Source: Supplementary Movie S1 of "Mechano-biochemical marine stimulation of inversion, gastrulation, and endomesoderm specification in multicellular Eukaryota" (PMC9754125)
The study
The authors shake cultures to mimic soft shoreline waves and test how sea anemone embryos (Nematostella vectensis) and colonies of the choanoflagellate Choanoeca flexa respond, and whether myosin II is involved.

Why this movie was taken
It is the unstimulated reference for the C. flexa experiments. C. flexa forms an open, curved sheet of cells joined through their collar microvilli; the flagella can lie on the inner or the outer side of the curve. The culture lacks the retinal-producing bacteria needed for its light response. The colony is live, untreated and unlabelled, in transmitted light on an inverted microscope; grey levels report no marker. The operator changed the focal plane during filming, so some changes in appearance come from focus. Single panel, 100 frames; frame interval and scale are not given.

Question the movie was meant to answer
Without flow stimulation, what is the colony's shape, on which side are its flagella, and does it move?

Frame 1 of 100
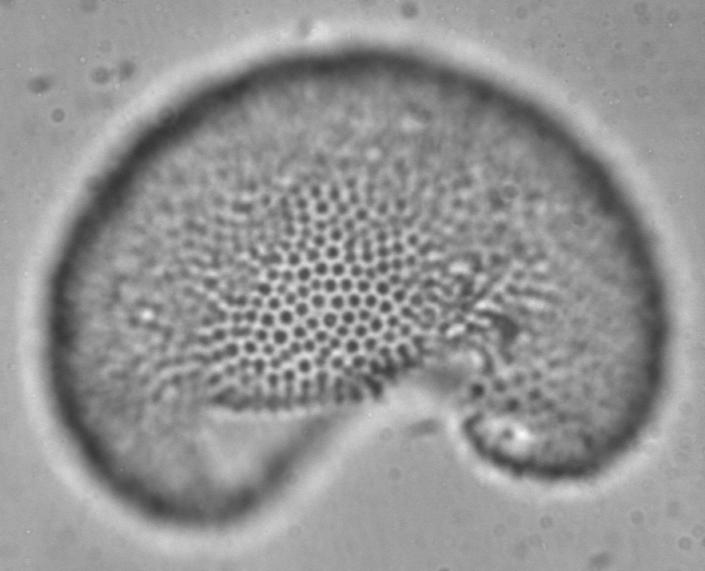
The subject is a single *Choanoeca flexa* colony, a sheet bent into a deep, open cup. From the cell spacing and the area covered it probably holds more than a thousand cells, far above the 10–200 reported for typical sheets (PMC7616088). Each cell has a rounded body, a collar of microvilli and one flagellum, and neighbours hold together through their collars. Because every cell points the same way, curving the sheet decides where the flagella beat. Other work shows that flagella-in colonies are relaxed, with widely spaced cells that filter bacteria well, whereas flagella-out colonies are tighter and swim better (PMC7616088). The switch takes about 10 s and probably depends on contraction of an actomyosin ring at the collar base, which changes the collar angle and flips the curvature. Darkness normally triggers it, but that route is disabled here without retinal, so this undisturbed colony provides the baseline for asking whether flow can act through myosin II.

The colony is now broadly expanded, its margin folded into two lobes around a notch, where the sheet's free edge is exposed. Where the focal plane comes nearest the sheet, cells pack in a near-hexagonal single layer, most likely seen as bodies end-on; this regularity fades elsewhere as the curved sheet leaves focus. No flagella fringe the smooth outer contour, which is consistent with flagella-in, but the blurred rim could hide them. Whether the colony moves cannot be judged yet.

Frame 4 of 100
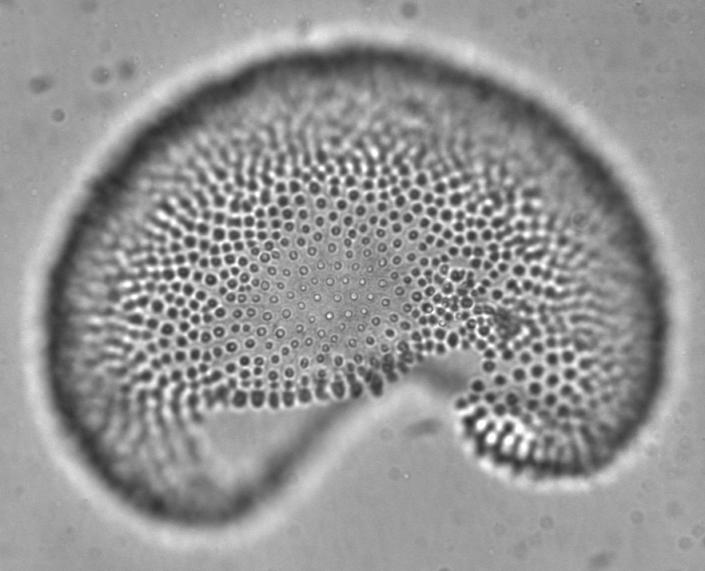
The colony holds its cupped form and stays in place, so no inversion or swimming has begun. The fold, notch and both lobes persist, and the free-edge row keeps its course. The apparent change in the cells is refocusing: the focal plane first drops from above the colony into the sheet, turning the central cells bright inside a ring of dark ones, and then climbs back toward the crown, so that the bright area shrinks inward. A reversal that spreads from the centre and closes on it again is what a smoothly domed sheet produces, not a contraction wave.

This view supports the single-layer reading. Along the free edge beside the notch, the cells line up in one row, and across the dome their bodies are evenly spaced with gaps between them. The unresolved collars probably span those gaps, acting as the linkers that set spacing and let the sheet bend. A small patch near the notch is crowded and irregular, perhaps where the sheet puckers or overlaps. On the smaller lobe, rounded bodies scallop the outer contour with no visible flagella beyond them. This strengthens the flagella-in interpretation, although no flagellum is resolved yet.

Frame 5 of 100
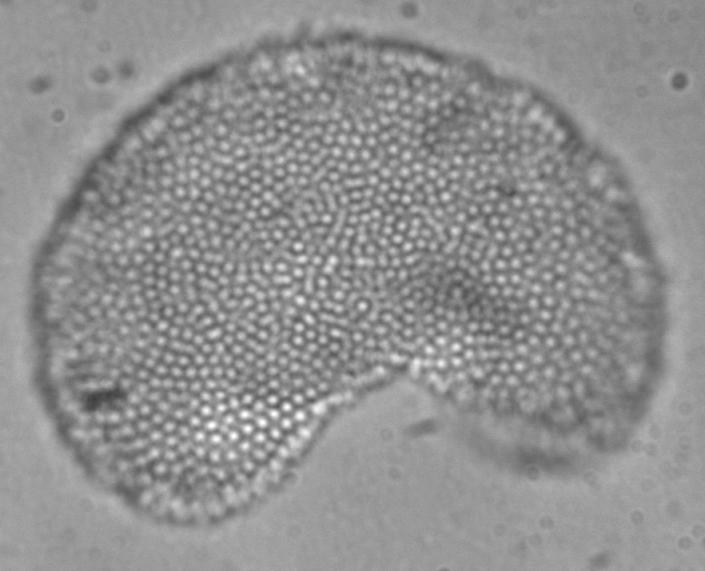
The colony keeps its open, curved form, and nothing indicates contraction or inversion. The abrupt change in the cells from dark to bright, now visible across nearly the whole sheet, is a large refocus, not a response by every cell at once. Individual neighbours cannot be traced across that jump.

The new plane shows how the cup is built. The larger lobe, previously an empty-looking space beyond a single row of edge cells, is now filled with close-packed cells out to its margin, while the smaller lobe's outer edge has blurred. The two lobes therefore lie at different depths. That earlier row was probably the rim of one wall, with another wall now seen beyond it across the cavity. The regular spacing throughout fits a continuous sheet held by collar contacts, although overlapping layers may contribute to the pattern.

The clearer outer contour is slightly bumpy, as expected of cell bodies facing outward, with no long flagella resolved. Flagella-in remains likely but unproven, and no swimming is evident.

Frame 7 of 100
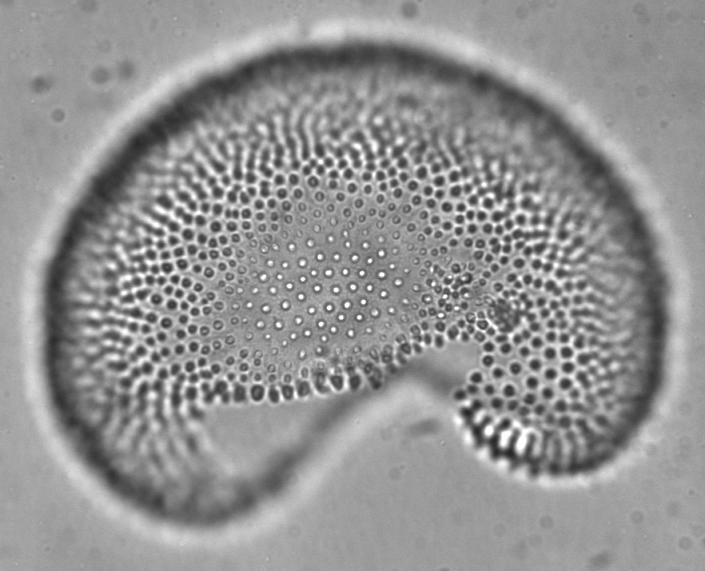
The colony is still a relaxed, open cup: its margin, notch and both lobes hold their positions, with no inversion or swimming. The cells' contrast reversal is another refocus, back to roughly the level of the earlier domed view.

That return supports the two-wall reading. The row of rounded bodies along the free edge is visible again, with an open gap between it and the blurred rim of the opposite wall, so this gap is probably the cup's mouth. Within the nearer wall, contrast shifts smoothly from central cells to those around them, as expected if one continuous sheet curves through the focal plane. Toward the margin the bodies draw out into radial rows, probably because the wall steepens and they are seen obliquely.

The crowded patch near the notch has reappeared in the same place, so it belongs to this wall; it could be a pucker or trapped material. Bodies scallop the smaller lobe's edge without resolved flagella, leaving flagella-in likely but unproven.

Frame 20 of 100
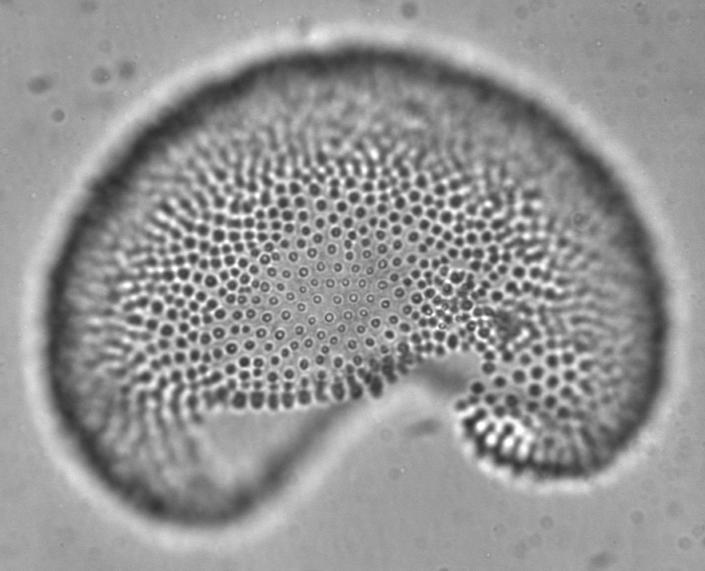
The colony holds its relaxed, cupped form: lobes, notch and free-edge row persist with no inversion, and the outline keeps its place in the camera field, so no swimming is seen. The free-edge row sits slightly nearer the cup's mouth, but a sloping wall viewed at a different focus could explain so small a shift.

Focus sweeps repeatedly through the sheet, so the cells' contrast reversals report depth rather than contraction. Each sweep moves the reversal outward from the central cells and back, roughly concentrically. The domed wall therefore returns to the same smooth curvature each time, as expected if steady collar contacts set it.

The central cells now lie near focus as small rings separated by gaps about as wide as their bodies or wider, room enough for the unresolved collars. The dot inside some rings may be an end-on structure or simply diffraction. The crowded patch near the notch persists. No flagellum is resolved, so flagella-in remains likely but unproven.

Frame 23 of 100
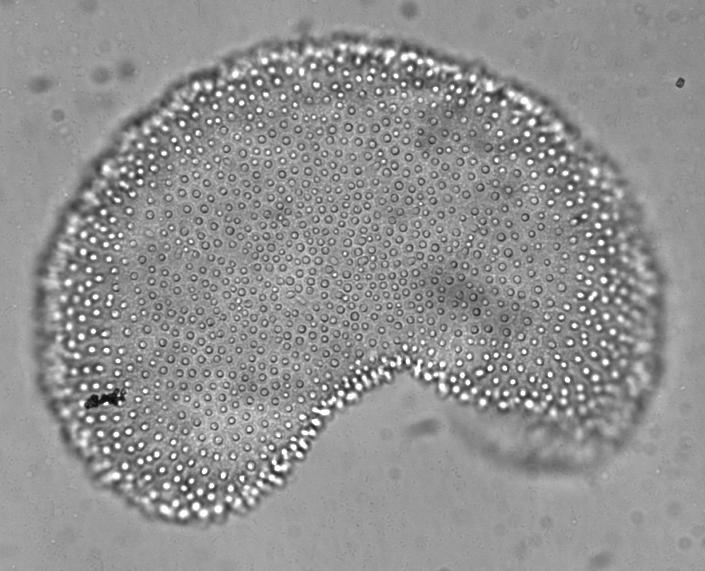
The colony stays a relaxed, open cup, and this deep refocus exposes its broad, flattened wall. Focus first moves within and above the domed wall before dropping to this plane, where separate cell bodies fill almost the whole area. Central cells share one focus as small rings, while those near the margin turn bright together: the sheet is nearly flat here and bends away only at its rim, where it probably curves into the domed wall. A particle beside the colony, sharp in this plane, suggests the wall rests on or near the dish floor, so the domed wall is probably the upper one.

The domed wall's free-edge row has vanished and its crowded patch is only a blurred shadow, supporting two separate levels. The collar-linked cells are not evenly spread through the sheet: the centre of this wall holds nearly twice as many cells per area as the dome's crown. Bodies remain separate, but the narrower gaps imply shorter-reaching or more upright collars here; local growth, differing tension or contact with the dish could explain it, and none is tested. No flagella extend from the bumpy rim, so flagella-in remains likely but unproven. The colony holds its place within the camera field.

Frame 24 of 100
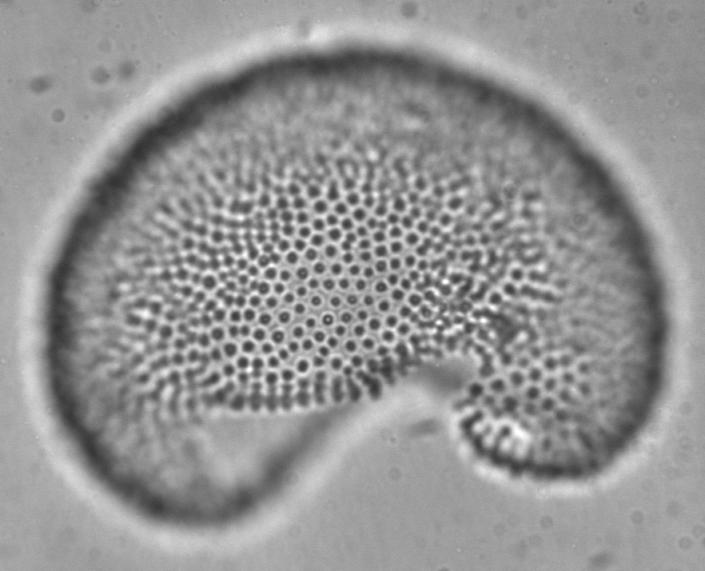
The colony remains a relaxed, open cup. Its jump from separate bright cells to dark, packed ones is the focus returning from the lower wall to the domed upper wall. The outer contour stays in place at both levels, so the sheet probably wraps around that side from one wall to the other, leaving the free margins and the cup's mouth along the notched side.

The two margins do not match. In the larger lobe the lower wall reaches well past the upper wall's row of edge cells, whereas in the smaller lobe the upper wall's cells overhang what was only a blurred shadow at the lower level. The mouth is therefore probably skewed, with cell contacts holding an asymmetric sheet in a stable curve.

The upper wall's cells look larger and darker through defocus, but the crown cells actually sit farther apart than those at the centre of the lower wall. Because the jump swaps one wall for another, the difference is regional, not a collar response in time. The flagella remain unresolved: if they point inward, they would lie between the walls.

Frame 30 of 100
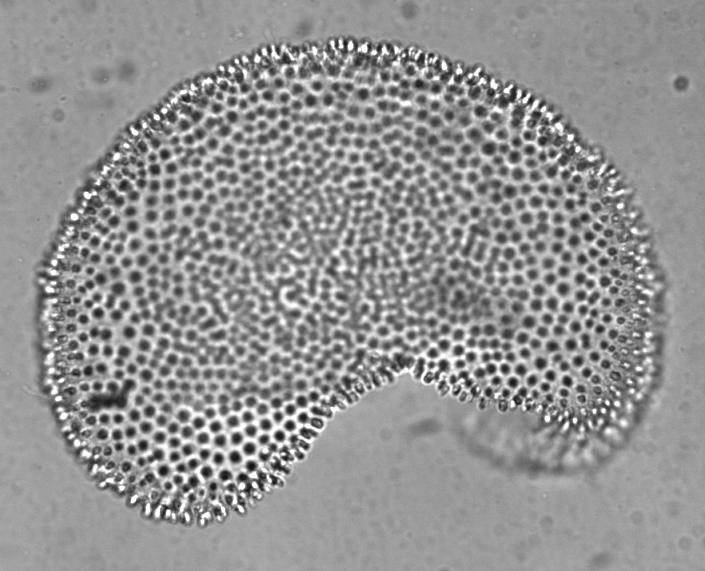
The colony is still a relaxed cup, and this focal plane appears to cut between its two walls at the widest level, giving the best evidence so far for flagella-in. Rim cells now lie side-on, their elongated bodies packed radially along the outer contour. If the flagella faced out, a fringe of collars and flagella should extend beyond these bodies around the whole edge. Instead the bodies end almost abruptly, with only a few faint hairs at isolated spots, perhaps filopodia, attached bacteria or stray flagella. Collars and flagella therefore probably face the cavity, although overlapping walls hide them there.

The lower wall's cells look dark, as upper-wall cells do when they lie below focus, while the rim and the notched edge are sharp. That wall is thus probably a shallow bowl with upturned edges, curved along its free margin too. The upper wall returned unchanged through the preceding refocusing, and the outline holds its place, so neither contraction, inversion nor swimming is evident.

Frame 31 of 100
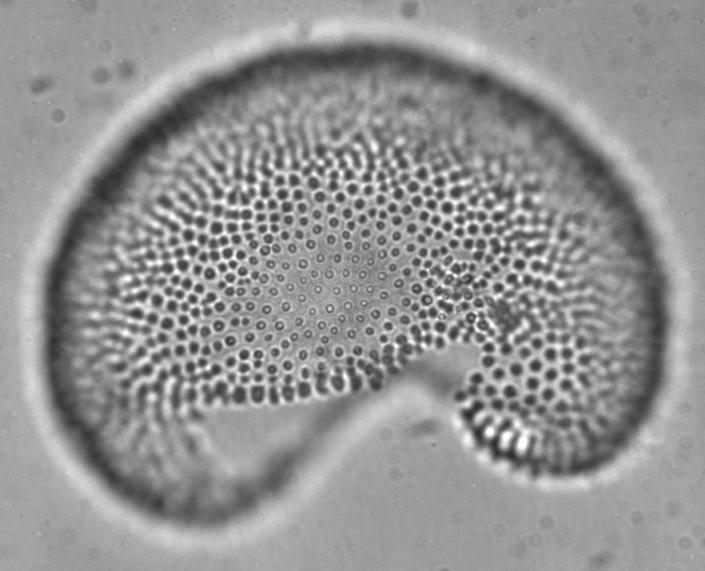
The colony remains a relaxed, open cup. The abrupt change in its cells is the focus climbing from the widest level to the crown of the upper wall, where the central cells lie near focus as small, well-spaced rings and their lower-lying neighbours turn dark. The free-edge row and crowded patch return to their earlier places, so the sheet has neither contracted nor inverted, and its outline has not moved within the field.

The pairing of these planes shows how deep the cavity is. The lower wall's cells were densely packed just now, yet both the mouth and the gaps between the crown cells look almost featureless, so that wall must lie well out of focus below. The relaxed sheet therefore probably encloses a roomy chamber where inward flagella could beat and draw in bacteria.

Along the smaller lobe's lip, elongated bodies again end without a resolved flagellar fringe. Flagella-in remains the best reading, although the flagella themselves are still unseen.

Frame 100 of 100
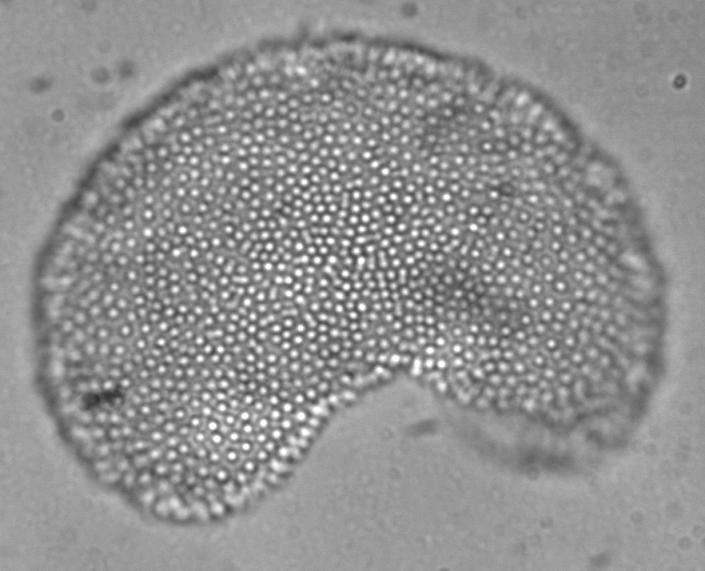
The colony ends as it began, a relaxed, open cup that has neither inverted nor swum away. Since frame 31 focus has repeatedly crossed the space between the walls and then visited mostly the lower wall. Planes at matching depths nearly superimpose, the cells shifting by only about a twentieth of their spacing, and a particle beside the colony also keeps its place. The present bright, numerous cells are therefore the lower wall again, not a contraction.

The middle planes support a hollow cup. Rim bodies stand side-on around a central space with no sharp bodies, and the upper wall's edge row and the lower wall's rim bound an open mouth. No flagellum or beating is resolved inside, where defocused walls overlap.

The outer rim never gains a flagellar fringe. The few hairs persist at the same sites, one on the long outer curve until at least frame 93 and one on the larger lobe until frame 97, though their number and bend vary. Attached filaments or stray flagella therefore fit better than passing bacteria. Flagella-in remains the best inference. Steady collar contacts probably hold this shape, though myosin activity is not measured and contact with the dish might also keep the colony still.

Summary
*Choanoeca flexa* builds a colony as a one-cell-thick sheet. Collar microvilli link neighbouring cells, and the sheet's curvature determines which side the flagella beat on. In other work the sheet inverts in about 10 s, probably through actomyosin contraction at the collar base (PMC7616088). Here the colony stays a relaxed, open cup from frame 1 to frame 100 (frame interval unknown).

Refocusing reveals its architecture. At frames 1–4 and 31, a domed upper wall ends in a row of free-edge cells. At frames 5, 23 and 100, a broad, nearly flat lower wall of about a thousand cells fills the larger lobe. At frame 30, rim cells lie side-on, probably where the sheet wraps from one wall to the other. Mid-level planes around frames 41–71 show a central space without sharp bodies, opening along the notch, where inward flagella would beat.

The cells' repeated changes between dark and bright follow focus. No contraction, inversion or swimming is visible, so collar contacts probably hold the curvature steady, although myosin activity was not measured.

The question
The movie answers the question partly. The colony's shape is clear: a deep, lobed cup with a skewed mouth, shown by comparing frames 1, 23 and 30. The colony also clearly stays in place: matching focal planes tens of frames apart (5 and 89, 6 and 87, 30 and 96) superimpose to within about a twentieth of a cell spacing. A particle outside it, sharp at frame 23 and so near the lower wall's level, also keeps its position. Limited motility is expected of flagella-in colonies (PMC7616088), but contact with the dish could also explain it. No beating was detected in the open mouth, where flagella may be end-on or out of focus.

Flagella-in is a well-supported inference. Rim bodies at frames 30–97 face outward without a continuous fringe. In two other movies of the study, flagella-out colonies show a clear outer fringe, so one here should have been visible. Still, no flagellum is resolved inside.

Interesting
First, packing differs across the sheet: the lower wall's centre holds nearly twice as many cells per area as the upper crown. Only about half the lower wall's cells have six neighbours; most others have five or seven. Such defects are proposed to let the sheet curve (PMC7616088). A crowded patch near the notch also persists and could be a pucker or trapped material. Confidence in the packing difference is high, but in its cause low. Membrane and actin labelling with three-dimensional segmentation could relate collar reach and neighbour number to curvature.

Second, a few faint hairs project from isolated rim sites and stay at those sites from frame 30 to at least frames 93–97, changing somewhat in number and bend. They could be filopodia that anchor the colony, misoriented flagella or attached filamentous bacteria; free bacteria are unlikely. Confidence in their persistence is moderate, in their identity low. Tubulin and actin staining, with a DNA stain for bacteria, would distinguish them.

Third, the lower wall is flatter than the upper one, and the mouth is skewed. The dish may flatten the sheet, or the asymmetry may be built in and steer feeding flow. Confidence in the shape is moderate to high. Imaging suspended colonies would test the dish's effect, and tracer beads would reveal flow.

